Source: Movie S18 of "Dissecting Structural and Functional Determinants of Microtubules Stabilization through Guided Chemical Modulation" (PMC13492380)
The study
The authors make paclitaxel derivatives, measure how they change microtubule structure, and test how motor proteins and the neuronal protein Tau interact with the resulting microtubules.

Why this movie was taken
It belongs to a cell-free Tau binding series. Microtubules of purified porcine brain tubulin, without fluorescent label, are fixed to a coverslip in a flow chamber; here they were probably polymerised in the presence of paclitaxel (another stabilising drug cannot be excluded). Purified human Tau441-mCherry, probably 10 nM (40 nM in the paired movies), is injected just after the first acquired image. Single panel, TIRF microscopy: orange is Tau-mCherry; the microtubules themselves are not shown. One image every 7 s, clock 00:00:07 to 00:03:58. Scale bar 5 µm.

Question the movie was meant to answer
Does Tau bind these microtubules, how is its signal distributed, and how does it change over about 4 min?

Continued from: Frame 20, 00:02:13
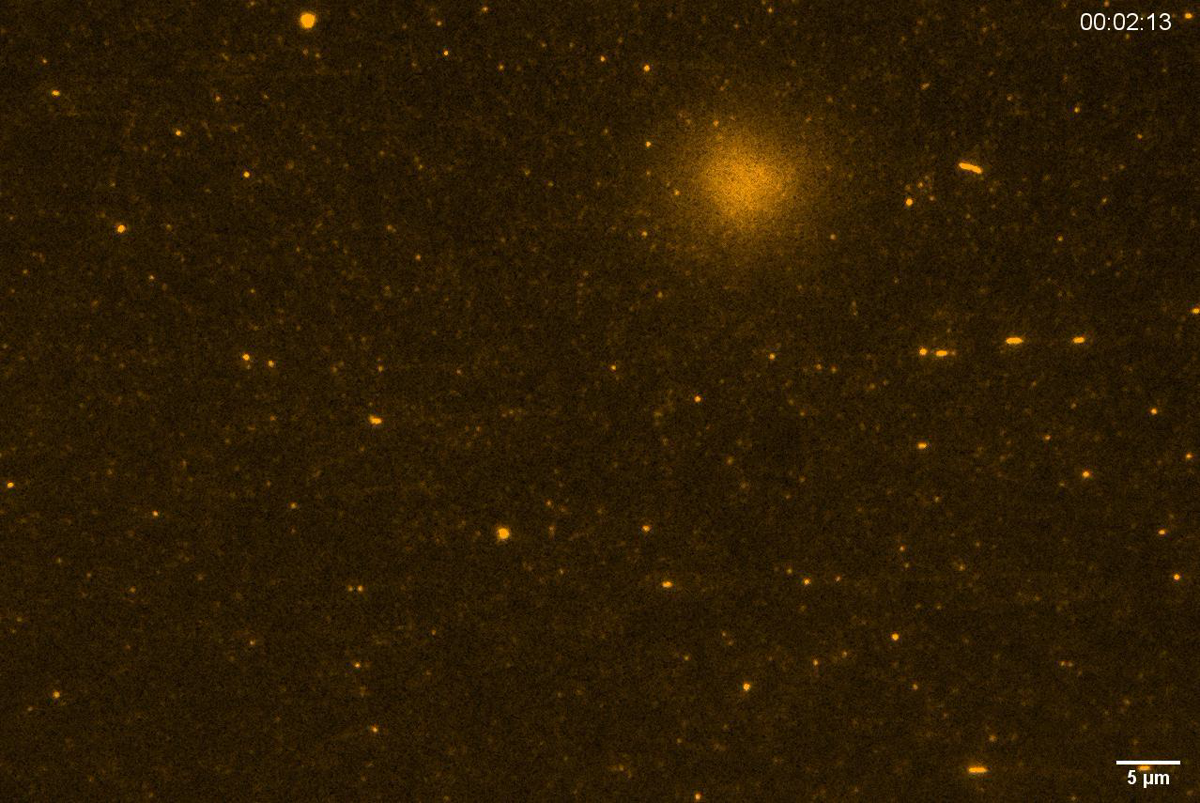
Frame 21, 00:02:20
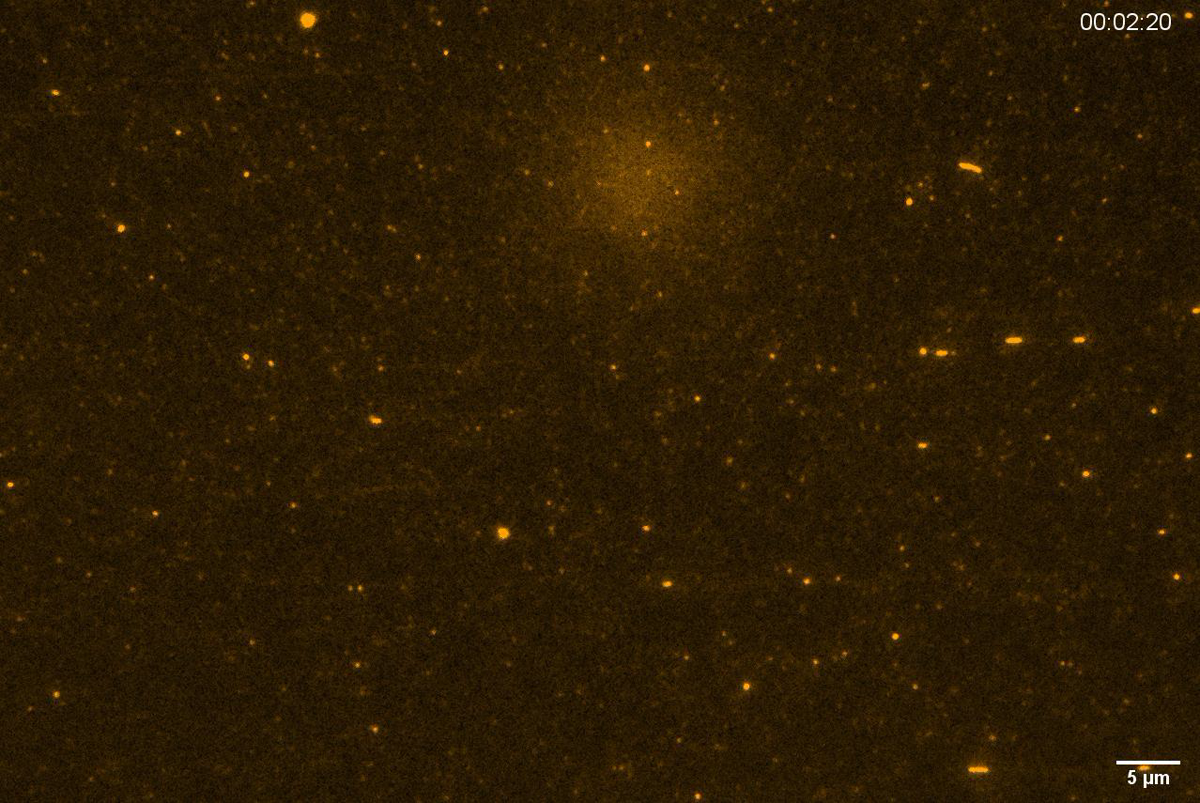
Tau-mCherry is still being added to the rod near the lower edge, which has lengthened from about 1.5 to 1.6 µm in 7 s and continues its steady growth. The other patches are essentially holding. The older patch and the fused rod keep their lengths, and the two young sites, the seed in line with the older patch and the left-half spot, stay in place as short elongated bodies. Their persistence again favours lattice-bound Tau held by its neighbours, although individual molecules could still be exchanging within a patch of constant length. The dim spot on the lower-half line also remains, so it was not a fleeting contact, but it has not spread. The lattice between patches is still only sparsely decorated, with faint lines near the noise.

The drifting particle has moved about 8 µm, becoming much dimmer and broader, which supports its moving away from the surface. The area it left shows no new bright patch, so its passage has not visibly seeded binding there.

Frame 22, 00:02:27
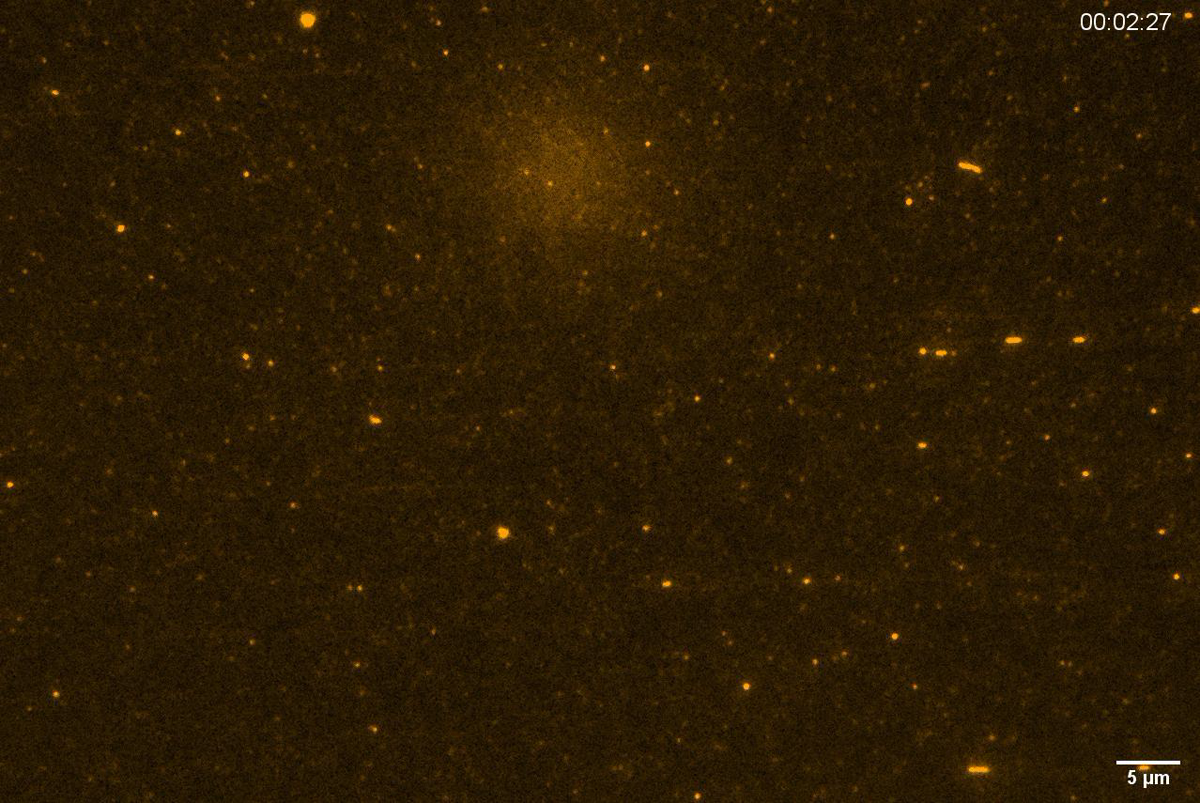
Tau-mCherry patches now differ clearly in behaviour. The rod near the lower edge goes on lengthening, to about 1.7 µm, having grown by roughly two tubulin-dimer lengths per second for more than a minute. The patch beyond the row, its younger in-line neighbour, the fused rod and the left-half patch all keep their positions and lengths, and the dim spot on the lower-half line remains round. For the patch beyond the row this plateau has lasted about a minute. Free Tau is shared by all of them, so depletion alone poorly explains a pause in some patches but not others; less favourable neighbouring lattice is more likely.

Below the patch beyond the row, a very faint spot has just appeared where nothing was visible before, too weak to judge. Tau on the intervening lattice stays sparse.

The drifting particle has moved about 7 µm and remains diffuse, so it is still away from the surface. Puncta beneath it look brighter and those it left look dimmer, as expected from its added glow rather than Tau binding or release.

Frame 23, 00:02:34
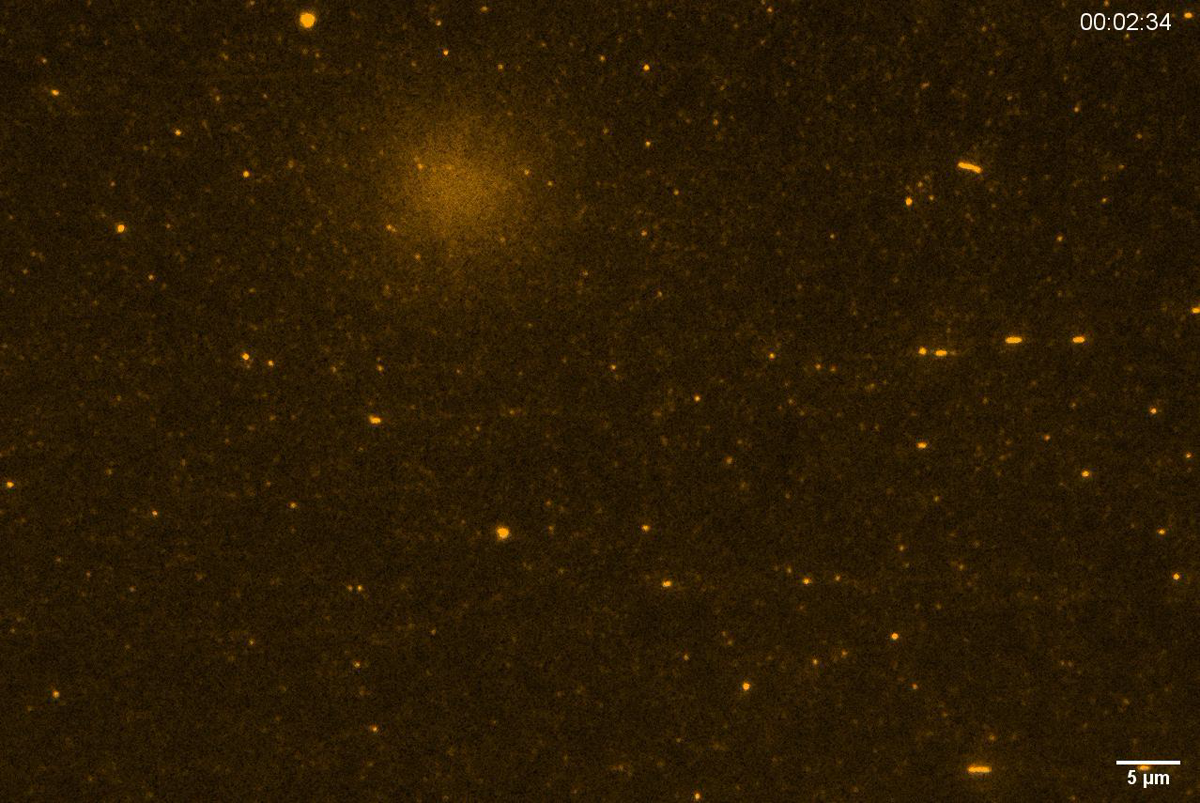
Tau-mCherry is still extending the rod near the lower edge, now about 1.8 µm, while the fused rod, the patch beyond the row and its younger in-line neighbour keep their positions and lengths. Their edges appear close to balance between Tau gain and loss, whereas the rod's do not.

The very faint spot below the patch beyond the row has stayed for a second frame, and a new dim spot has appeared on the long faint line leading away from the row of three. Tau may be gathering at both as fresh seeds.

Beside the left-half patch, the lattice again shows a faint, broken Tau line running several micrometres to one side, at about the same strength as before. That supports a microtubule carrying sparse Tau next to a steadier dense patch, though the line remains close to noise. Tau is therefore not filling this neighbouring lattice quickly, even with a dense patch at its end.

The drifting particle has moved about 8 µm and looks brighter and more compact, so it is probably nearing the surface again. The area it left shows no new patch.

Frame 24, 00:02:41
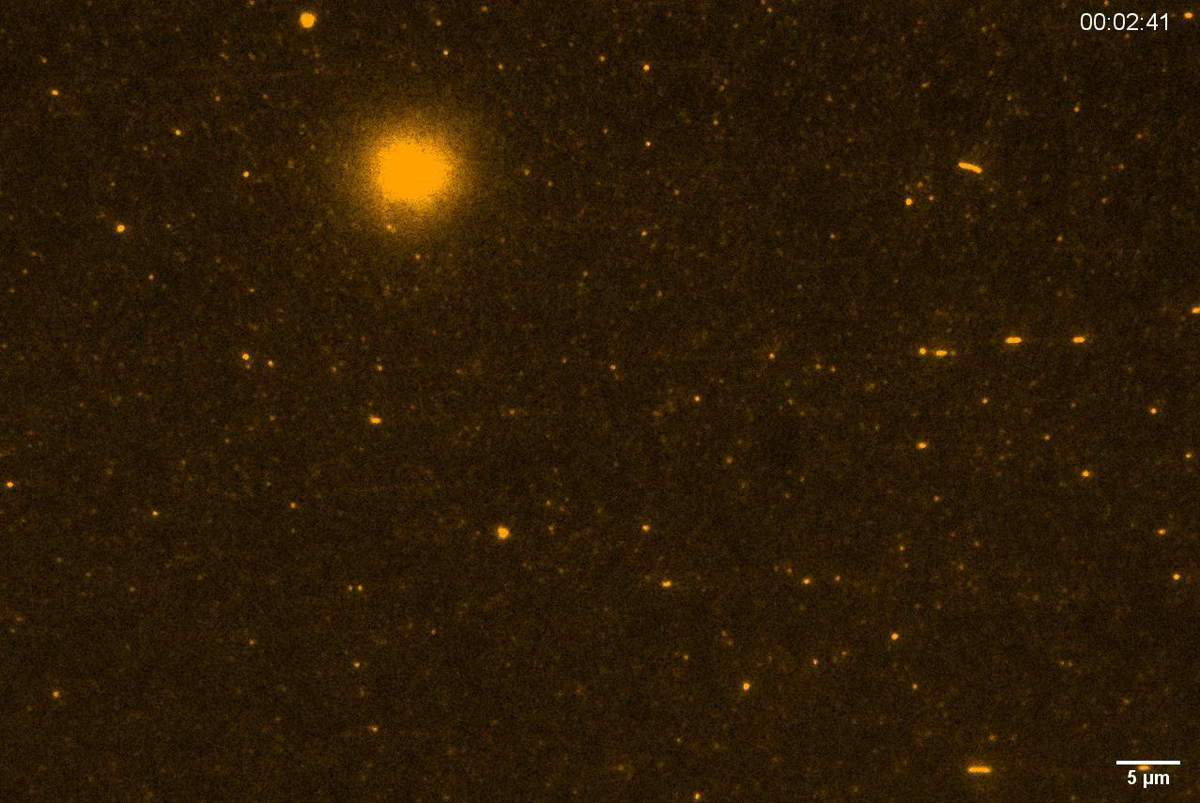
Tau-mCherry is concentrating quickly at a new site below the patch beyond the row: the faint spot seen there in the last two frames has more than doubled in brightness within 7 s. It is still round, so it could be a lattice seed or a growing cluster on the glass. The dim spot on the long line leading away from the row has also strengthened. New sites are therefore still being started minutes after Tau arrived.

The established patches keep their positions and lengths over this step, including the fused rod, the patch beyond the row and its in-line neighbour; the lower-edge rod gains too little in 7 s to resolve. Beside the left-half patch, the faint Tau line is hard to see but has not weakened beyond the noise, so no release of Tau should be inferred. The contrast still fits two binding states: weakly held, scattered Tau and a dense patch retained by its neighbours.

The drifting particle has moved about 4 µm and become far brighter and more compact, supporting the earlier suspicion that it was nearing the surface. It remains a broad, round glow rather than a filament-shaped signal, so it is not Tau loading onto a microtubule, and the area it left shows no new patch.

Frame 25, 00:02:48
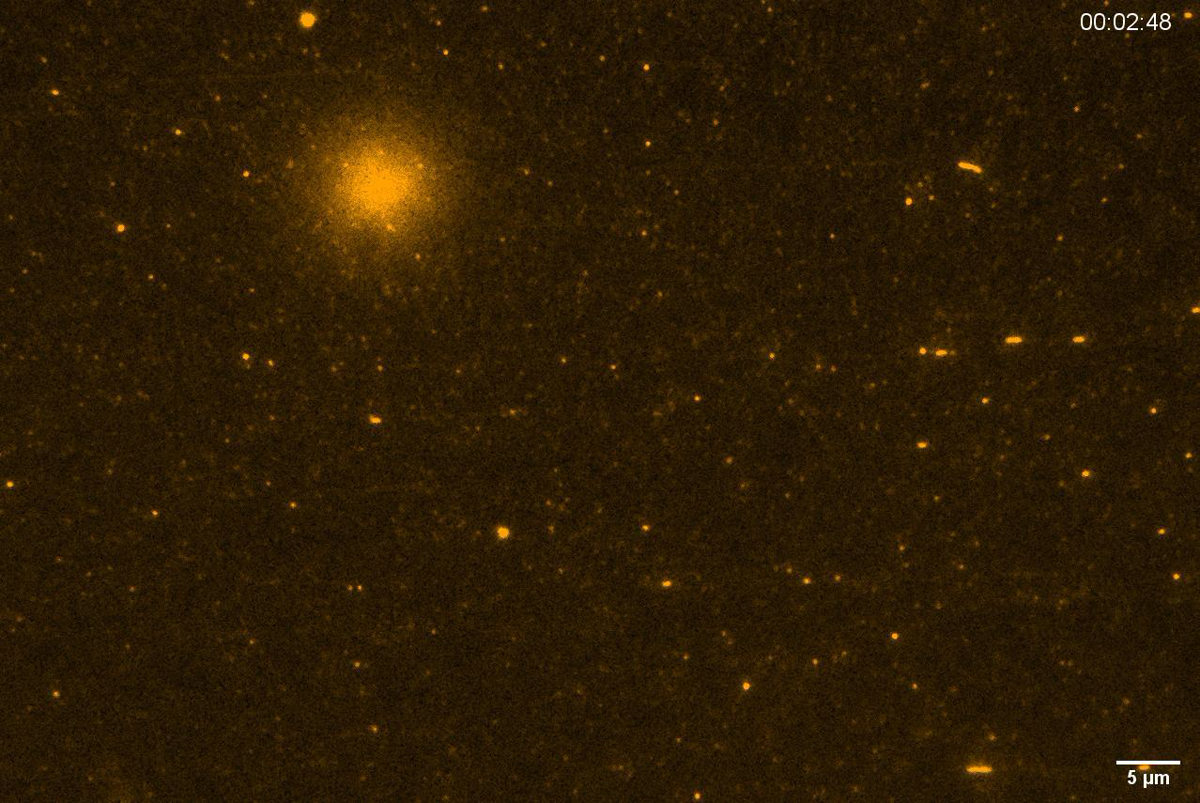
Tau-mCherry is still adding to the rod near the lower edge, which has reached about 2 µm and is clearly longer than any single patch elsewhere apart from the fused rod. The fused rod, the patch beyond the row, its younger in-line neighbour and the left-half patch keep their positions and lengths, so Tau gain and loss at their edges still look close to balanced.

The new spot below the patch beyond the row has brightened again in place while remaining round. Tau may be collecting at another seed there, or on a cluster stuck to the glass. The dim spot on the long line leading from the row has strengthened too, and another is just emerging beside the far end of the lower-half line. The sparse coat beside the left-half patch is still near noise, so the dense Tau there has not spread onto it.

The drifting particle has moved about 3 µm, dimmed and broadened, probably lifting away from the surface again. It leaves no filament-shaped deposit, only small puncta that its glare could previously have hidden.

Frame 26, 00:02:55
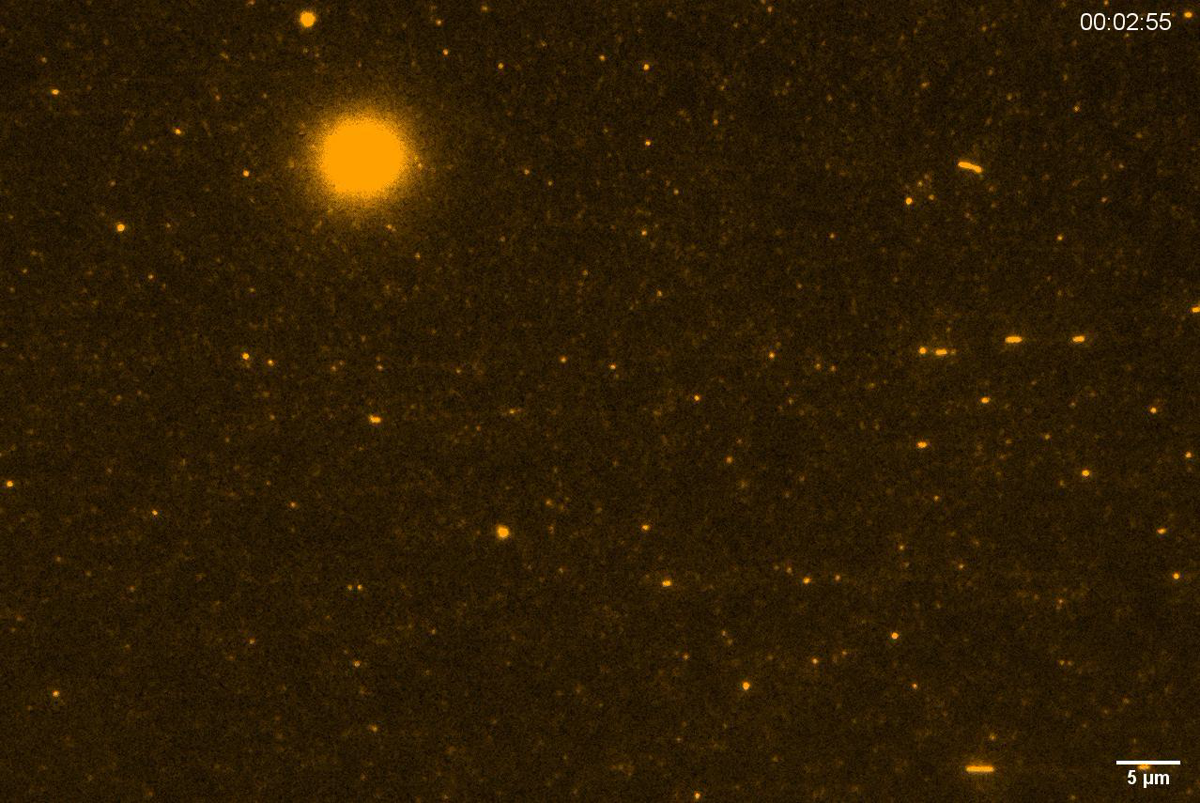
Tau-mCherry has visibly extended the rod near the lower edge, from about 2.0 to 2.2 µm in 7 s, one of its larger single steps. The fused rod, the patch beyond the row, its younger in-line neighbour and the left-half patch keep their positions and lengths. The same Tau solution thus feeds one envelope that keeps spreading and several that do not, while most of the lattice stays sparsely decorated.

The spot below the patch beyond the row has gained further brightness and may be starting to stretch along the filament direction. Continued gain makes a passing fluctuation less likely, but its shape is still too close to the resolution limit to separate a lattice seed from a cluster on the glass. The emerging spot beside the far end of the lower-half line has strengthened.

The drifting particle has moved about 3 µm and become much brighter and more compact, so it has probably approached the surface; my suggestion that it was lifting away was at best momentary. Its glow is round and saturated, hiding any Tau binding beneath it, and is not evidence of microtubule loading.

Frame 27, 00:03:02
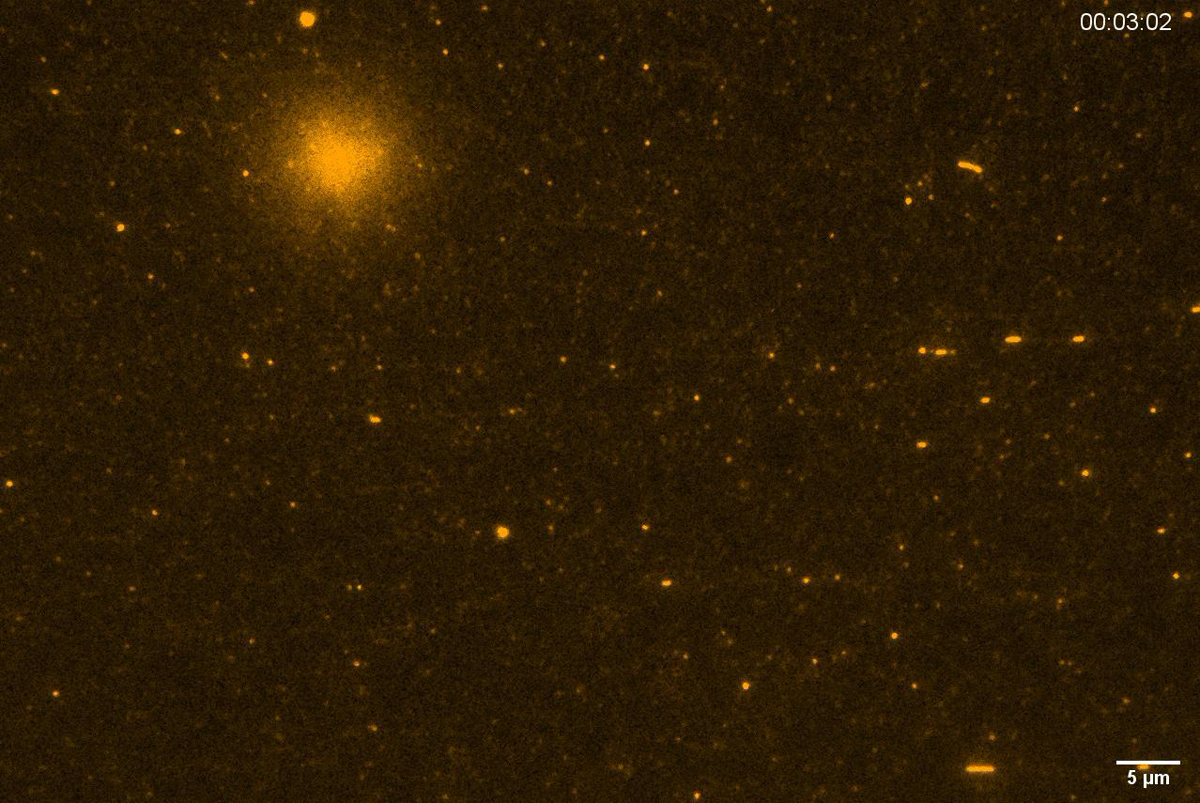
Tau-mCherry at the new site below the patch beyond the row now forms a body distinctly longer along the filament direction than across it, about 0.8 by 0.6 µm. Glass-bound puncta of similar brightness stay round, so Tau there is probably spreading on a microtubule as a small envelope. The rod near the lower edge has edged up to about 2.3 µm. The fused rod, the patch beyond the row and its younger in-line neighbour show no resolvable change in 7 s, and the left-half patch remains a short elongated body with no Tau filling the lattice beside it.

In the row of three, the gap between the middle and outer members looks slightly more filled. Tau may be bridging two sites on one microtubule, as it did in the fused rod, but the change is close to the noise and needs to persist.

The drifting particle has moved about 2 µm, dimmed and broadened, so it has probably lifted from the surface without sticking. The area its glare hid shows no dense, filament-shaped Tau, although residual glow could still mask weak binding.

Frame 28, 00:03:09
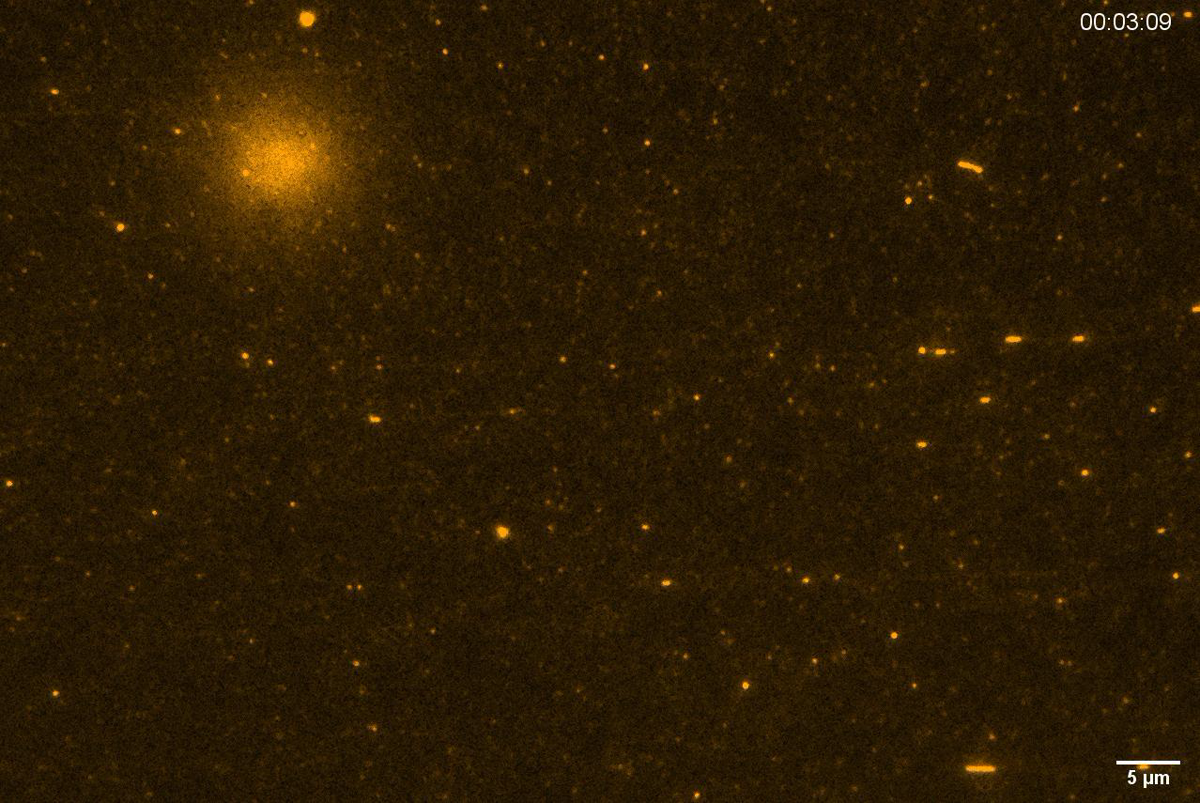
Tau-mCherry is still spreading at two sites. The small envelope below the patch beyond the row and the rod near the lower edge, now about 2.4 µm, both continue their gradual lengthening, although each gain in this 7 s is barely resolvable. The fused rod, the patch beyond the row, its younger in-line neighbour and the left-half patch keep their positions and lengths, so net Tau addition at their edges remains too small to see. In the row of three, the gap between the middle and outer members looks open again, so the possible bridging I noted 7 s ago was probably fluctuation in sparse Tau or noise.

Beside the left-half patch, the faint Tau line remains near the noise, unchanged and too weak to count as loading.

The drifting particle has moved about 4–5 µm and become slightly dimmer and broader, so it is still unattached. The area it left shows no dense, filament-shaped Tau, which now makes hidden binding there less likely.

